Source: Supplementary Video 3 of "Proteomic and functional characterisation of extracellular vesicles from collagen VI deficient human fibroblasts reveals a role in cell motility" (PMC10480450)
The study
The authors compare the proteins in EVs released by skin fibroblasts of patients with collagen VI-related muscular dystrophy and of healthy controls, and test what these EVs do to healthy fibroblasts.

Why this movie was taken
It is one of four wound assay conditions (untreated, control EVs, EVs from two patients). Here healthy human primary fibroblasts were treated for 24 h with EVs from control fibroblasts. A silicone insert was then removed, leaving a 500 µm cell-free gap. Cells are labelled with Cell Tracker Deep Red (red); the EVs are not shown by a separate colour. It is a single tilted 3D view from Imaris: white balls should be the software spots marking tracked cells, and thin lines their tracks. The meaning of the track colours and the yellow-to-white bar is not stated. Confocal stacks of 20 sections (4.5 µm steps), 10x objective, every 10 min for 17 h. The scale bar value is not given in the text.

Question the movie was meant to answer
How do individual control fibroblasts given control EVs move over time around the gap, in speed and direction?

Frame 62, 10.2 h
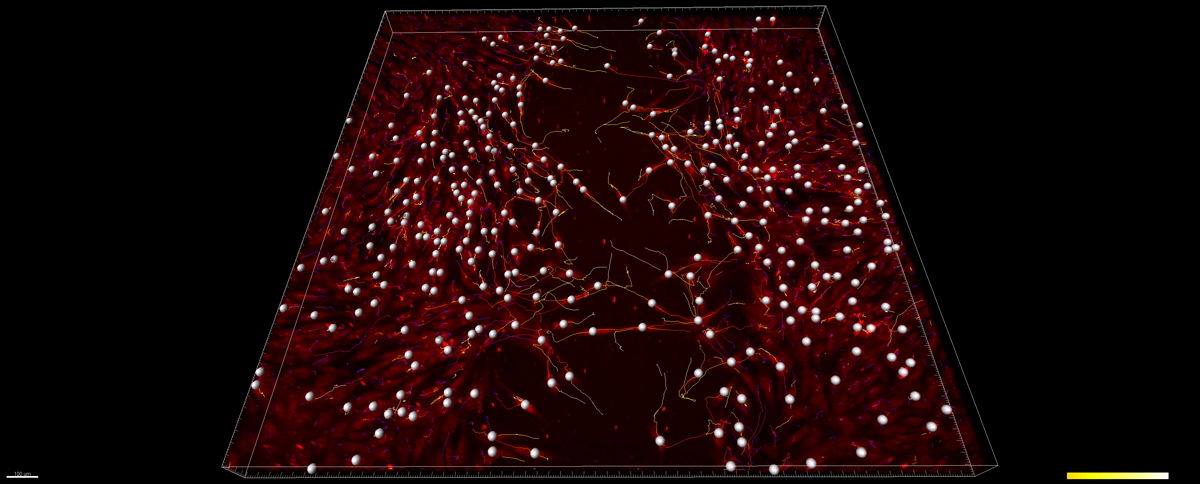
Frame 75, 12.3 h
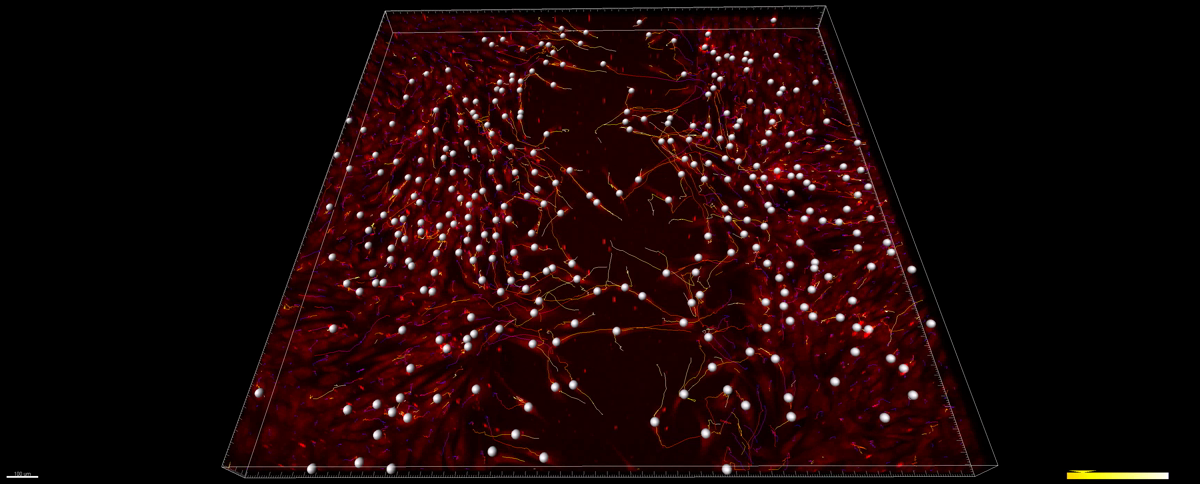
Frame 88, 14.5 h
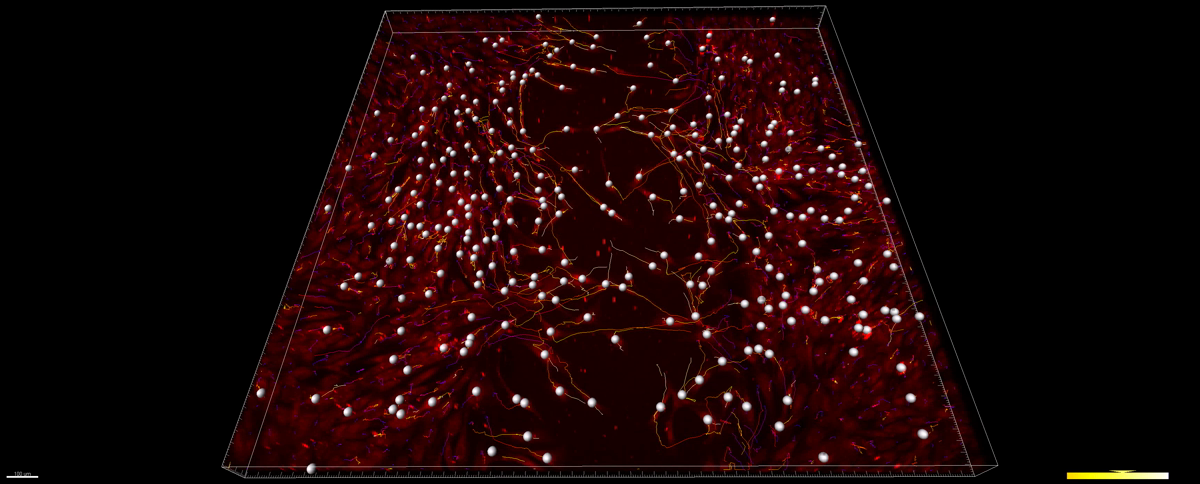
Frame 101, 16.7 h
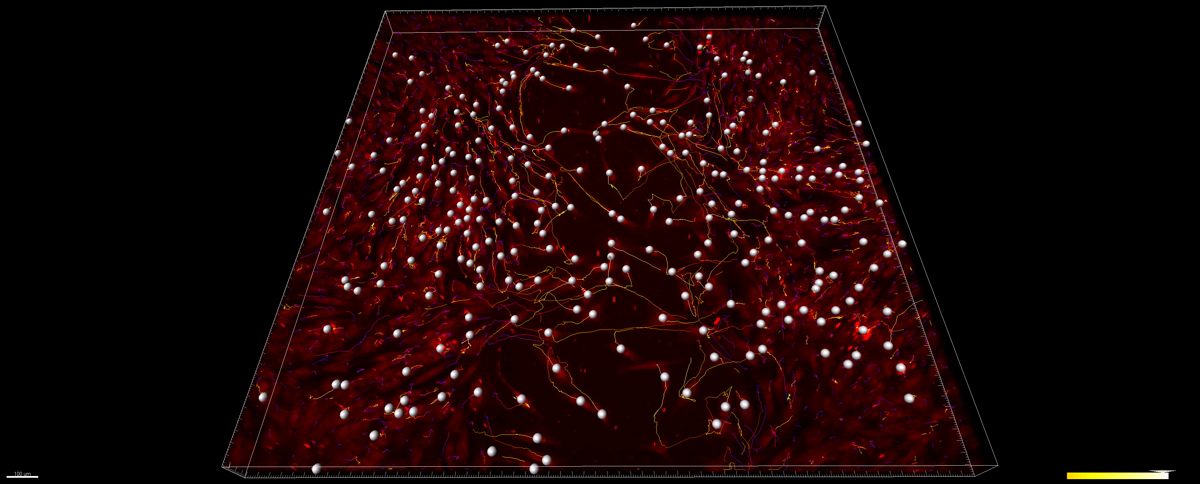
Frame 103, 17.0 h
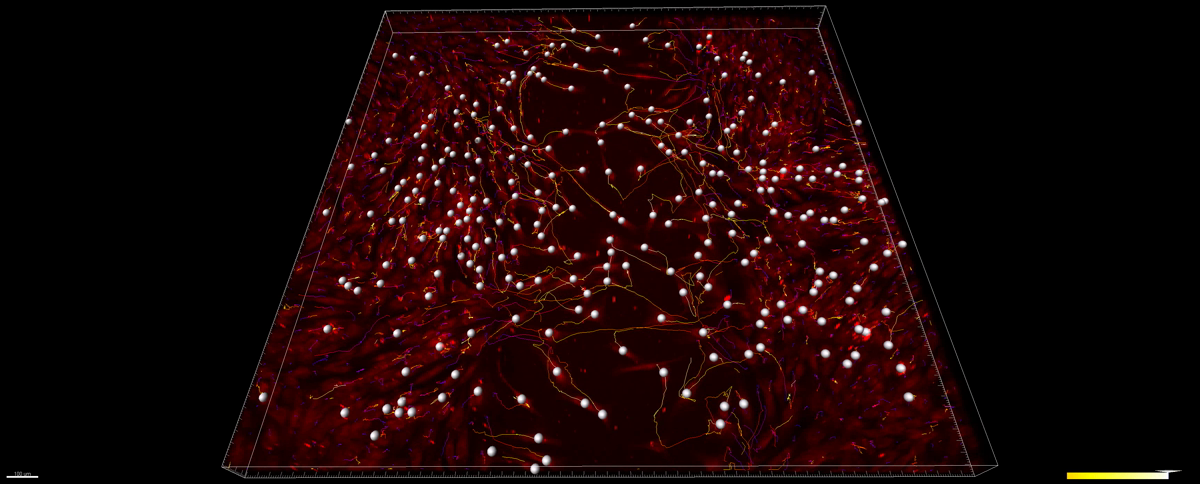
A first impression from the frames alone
Successive fibroblasts reuse one curved route, and a second cell comes to rest where the first had stalled. Seen in frames: a tracked cell leaves along a curved route and stops in open space at about 12.0 h, where its track becomes a dense scribble. A second spot follows the same curve from about 12 h, comes close by about 15.0 h and then sits at nearly the same stop to the end. A third follows behind it. Around 15.0-15.5 h the first spot either moves aside along the gap or is lost or merged, so identities are uncertain. Known: fibroblasts can follow deposited matrix and aligned neighbours. Inference: the first cell may leave a trail that guides followers and ends where it stopped, or the substrate there may be locally unfavourable. If the first cell really moved aside, an arriving follower may restart a stalled leader. This goes beyond simple following because the stopping place is shared too.

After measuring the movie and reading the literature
Shared route and stop is mostly tracking confusion
Two skin cells that seemed to use the same curved path and stop at the same place came by different paths, the second was still creeping when the movie ended, and the first cell's late track follows a marker with no spread cell under it.

What could not be shown comes first. Without raw stacks or track IDs, the moment at which the leading cell's marker changes owner cannot be fixed, and nothing here stains a trail. A test for shared stops across the movies depends on its thresholds.

Fibroblasts invade the gap singly and in short files. In one event, near the front right, a leader seemed to stop and a follower on the same curve to rest at the same point.

The place is real. The leader's marker hovers there from 11.8 to 15.0 h, and the follower's marker ends 9-10 µm away.

The route was mostly not shared. The leader came from above along the gap, the follower from the right border; 66 of 260 µm of the follower's path lies within 15 µm of the leader's, against all points of one visible tandem pair. Changing the assumed perspective does not rescue it. The follower was still 52 µm away at 15 h and still moving, though slowing, at the end. Neither candidate third cell follows the curve.

The leader's later identity is doubtful. At about 13 h a red body draws left while the marker jumps onto a body arriving from the right; bodies touch and part by 15.2 h. The marker that then moves aside has no spread cell under it. Of 2,089 marker-frames in this gap, three are bodiless, and all three are this marker. A compact speck appears just beyond when it vanishes. I infer a swap to debris. The leader rounding up and coming loose is the main rival: in the untreated movie a compact object gives the same dark surround and later becomes two markers, as a dividing cell would.

Do later cells stop where earlier ones stopped? In this movie 14 of 48 did, against 80 of 244 at points merely passed, and only one of five settings favours an excess. Against my reading, the untreated and intermediate movies were above control in five of five settings, the mild in three. Crowding was not matched, so that is a lead about other movies, not support for this event.

The paper plots only speed and straightness and says tracks were manually corrected. Trails that guide followers are known. This single event adds no evidence for them; a tracking error during contact plus a cell creeping into open space is the better account.

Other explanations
1. Trail left by A guides B and ends at A's stop. FOR: last quarter of B's path converges on A's; B slows there; shared stops exceed control in most settings in the other movies. AGAINST: about three quarters of B's path is separate; B had not stopped; no excess in this movie. No matrix or trail label, so untested. 0.08.
2. Locally poor substrate. FOR: A's marker dwells about 3 h and B slows. AGAINST: a second body spread over the place at frames 82-90. 0.05.
3. Contact inhibition between meeting bodies. FOR: X-shaped contact at 88-89, parted by 92. AGAINST: the dwell began at frame 72, before that contact; identities are ambiguous. 0.3 as a part-explanation of the departure.
4. Arriving B restarts stalled A. AGAINST: B was about 70 µm behind (centre to centre) at frame 88, and the marker that leaves has no spread body. FOR: their outlines may touch. 0.03.
5. A rounded up and detached. FOR: compact speck at 97-98; rounded cell case in the untreated movie. AGAINST: an elongated body persists at the left; small specks come and go elsewhere. 0.25.

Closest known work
Nearest opened: PMC7190671, HT1080 followers move along exosome trails left by leaders. Same leader-follower idea and EV setting; differs in labelled trails and cancer cells.
PMC8257581 (opened): MDCK cells leave fibronectin and laminin footprints that direct their later path. Same trail idea; single-cell retracing, with staining.
PMC10431708 (opened): fibroblasts leave membranous tracks that cancer cells follow. Same trail maker; different follower.
PMC4761371 (not opened, abstract): contact inhibition of locomotion.
PMC13106940 (not opened, abstract): identity switching as a common tracking failure.
What would be new is a shared stopping place; this event does not establish it, so nothing is left as new.

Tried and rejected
First chance test: unmatched controls and wrong gap edges in one movie. Repeated with time-matched controls (planted stops recovered 37/48, 52/70, 75/101, 27/31) and four threshold settings; results shift with thresholds and points within a movie are not independent, so no p value. First survey of bodiless markers left out the site by its window and missed the known case; widened window found it. Auto-link of A past frame 92 jumped to B; late A positions were picked by eye and re-measured. Bleaching is slight at B over frames 70-103 (68 to 61) and cannot explain the dark surround of A.

